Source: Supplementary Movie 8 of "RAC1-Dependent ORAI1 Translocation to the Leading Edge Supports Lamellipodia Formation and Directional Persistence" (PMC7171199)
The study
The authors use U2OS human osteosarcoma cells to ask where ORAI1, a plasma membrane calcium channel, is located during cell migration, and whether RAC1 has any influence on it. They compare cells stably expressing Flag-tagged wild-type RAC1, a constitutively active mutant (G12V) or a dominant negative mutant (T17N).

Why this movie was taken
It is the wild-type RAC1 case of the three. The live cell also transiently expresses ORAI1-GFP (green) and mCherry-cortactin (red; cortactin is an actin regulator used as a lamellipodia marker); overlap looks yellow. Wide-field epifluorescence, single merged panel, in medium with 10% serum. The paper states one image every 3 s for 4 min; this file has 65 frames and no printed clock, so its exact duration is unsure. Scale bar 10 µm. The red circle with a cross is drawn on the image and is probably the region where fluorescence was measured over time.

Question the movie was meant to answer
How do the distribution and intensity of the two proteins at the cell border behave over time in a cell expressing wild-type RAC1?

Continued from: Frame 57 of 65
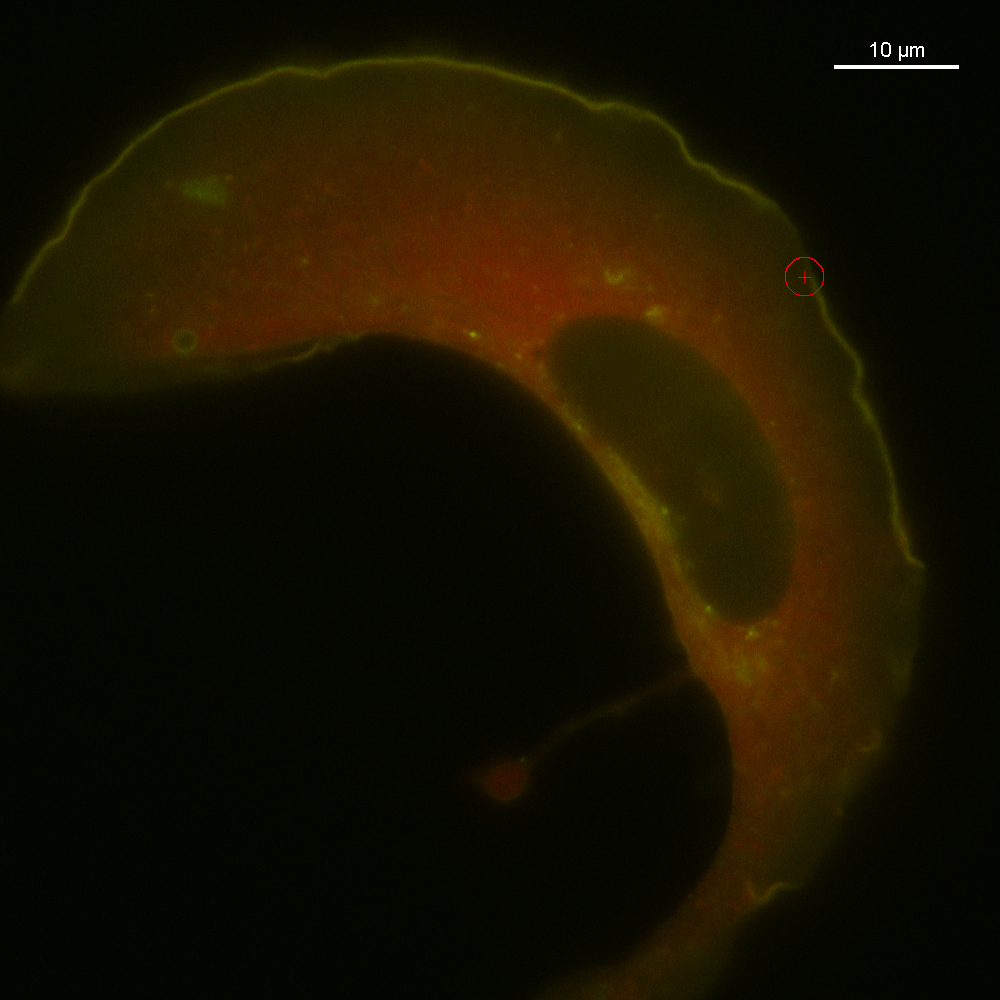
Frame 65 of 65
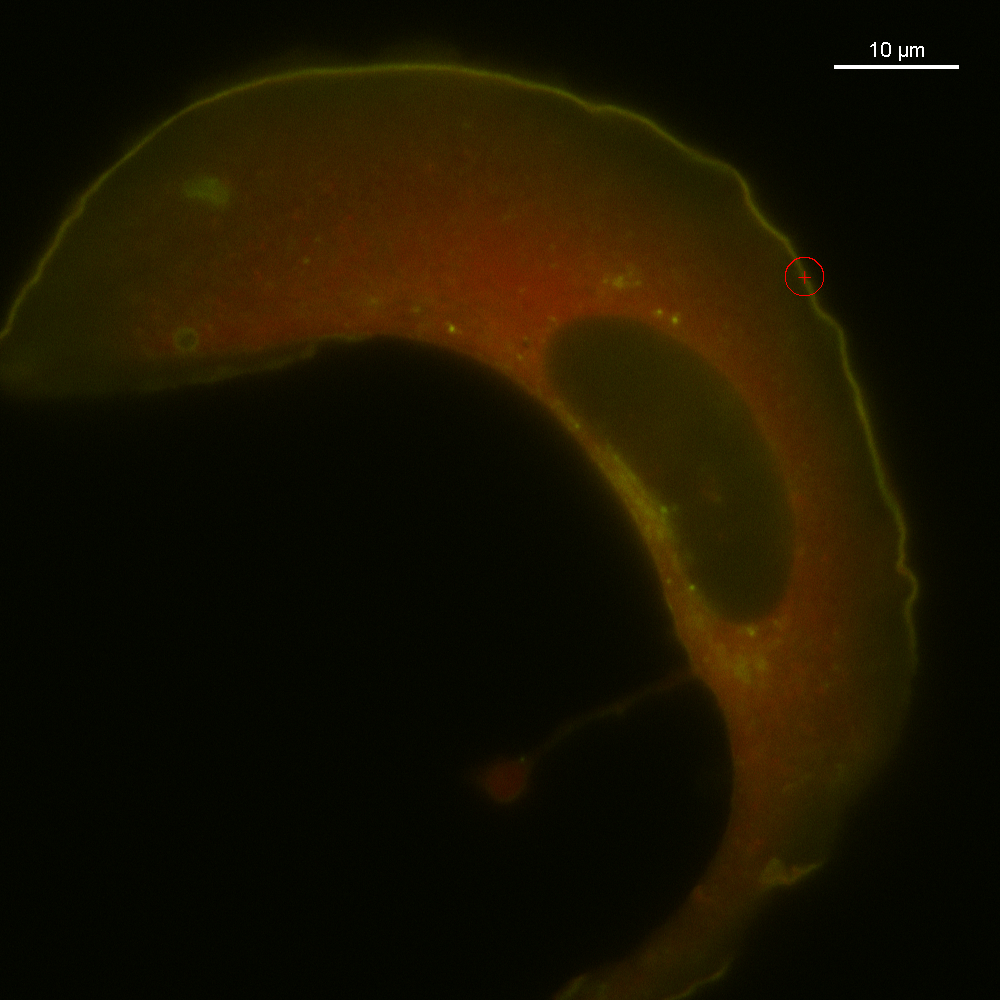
The outer edge returns to a largely shared withdrawal state, so ORAI1 and cortactin again form a nearly continuous rim. Just above the mark, the dim margin draws back by about 0.6 µm and its gap closes between frames 58 and 61, roughly 9 s. Beside the lower nucleus, the rim then extends about 7 µm downward as the bulge pulls in. This weakens my idea of a wave travelling steadily toward the top arc: bright stretches now spread the other way too.

The right shoulder is an exception, its notch filling outward while its rim stays bright. The lower fold broadens into a patch, as expected if raised membrane lies down, and the concave-side fold fades. Over the top arc, the faint sheet grows to reach 1 to 1.5 µm beyond the sharp rim while the rim itself keeps drawing inward.

Over the movie, the two labels repeatedly gather and fade together at the border without net migration. When the line sharpens, it gains far more signal than the strip of cell across the margin does, so most of the label is gathered locally, by folding or compaction, rather than delivered. In fibroblasts, RAC1 activity near the edge is on during protrusion and off during retraction [PMC4766498], so this rim is not a simple readout of active RAC1, and ORAI1's presence does not show calcium entry.

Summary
This polarised U2OS cell extends and withdraws its thin outer lamella in local cycles, mostly by 0.3 to 1 µm, while its nucleus, rear and tether barely move. In migrating cells generally, active RAC1 drives branched actin through WAVE and Arp2/3, and cortactin stabilises the branches. If frames are 3 s apart, ORAI1 and cortactin start as a broken rim, sharp along about 40% of the outer margin. The rim joins to about 70% by 48 s as the edge withdraws, falls to half by 72 s as sectors advance, and reaches about 86% by 96 s when some 60% of the margin draws in. From about 108 to 168 s, neighbouring sectors swap between a sharp rim and a dim, spreading edge within 6 to 10 s. By 192 s the rim is again nearly continuous, and along the top arc it has moved about 1.5 µm inward while a faint sheet spreads 1 to 1.5 µm ahead of it. As the line sharpens, it gains about 10 to 13% of the label in a strip across the margin, yet the strip's own total rises by only 0 to 2% on average. Both labels are therefore mostly gathered locally, probably by folding or compaction of the membrane with its actin, with little net delivery.

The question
The movie answers this partly. ORAI1 and cortactin share the outer border throughout, and their line sharpens and fades almost in lockstep, in patches that last seconds to tens of seconds. Elsewhere the labels do separate: a cortactin-rich, ORAI1-poor body slides about 6 µm toward the tail between about 30 and 96 s. This fits earlier work in U2OS cells, where ORAI1 binds cortactin and calcium entry supports ruffling [PMC5428229]. Frames 1, 17, 33, 49 and 65 show the broken rim, its joining, its local loss below the mark and its return; frames 37 to 41, 46 to 48 and 53 to 61 show the fastest switches. The marked region is fixed while the margin crosses it, so its readings mix edge movement with real intensity change. In the study's other movies, the cell with constitutively active RAC1 also makes and breaks a shared rim in patches, while the dominant negative cell has almost no such rim. So RAC1 function may be needed for the rim, but switching of the expressed RAC1 is not needed for its local cycling; each case is one cell.

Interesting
First, the shared rim sharpens as an advancing margin turns back, strongest one or two frames (3 to 6 s) after the fastest withdrawal, although some advancing stretches keep it. In fibroblasts, RAC1 activity near the edge is off during retraction [PMC4766498], so the rim may mark lifted folds more than active protrusion. I am confident of the trend, less so of the cause. TIRF or confocal stacks with a neutral membrane dye, tracked along the moving edge, would test it.

Second, a ring-shaped compartment and an ORAI1-rich patch in the far arm each drift inward by about 2 µm in 192 s, roughly 0.6 µm/min. The ring carries ORAI1 on its boundary and looks darker for cortactin inside, as a fluid-filled vacuole would. It could be a macropinosome; the drift is clear, the identity is a guess. A cortactin-rich arc also forms beside the patch at about 72 to 120 s. Dextran uptake and microtubule or actin inhibitors would help.

Third, withdrawal sometimes aligns over tens of micrometres, although neighbouring edge movements otherwise match only over about 10 µm, and no steady wave direction appears. Membrane tension or contractility may couple sectors; confidence is low. Edge-velocity maps with a RAC1 activity sensor, osmotic shifts or myosin inhibition could separate these.

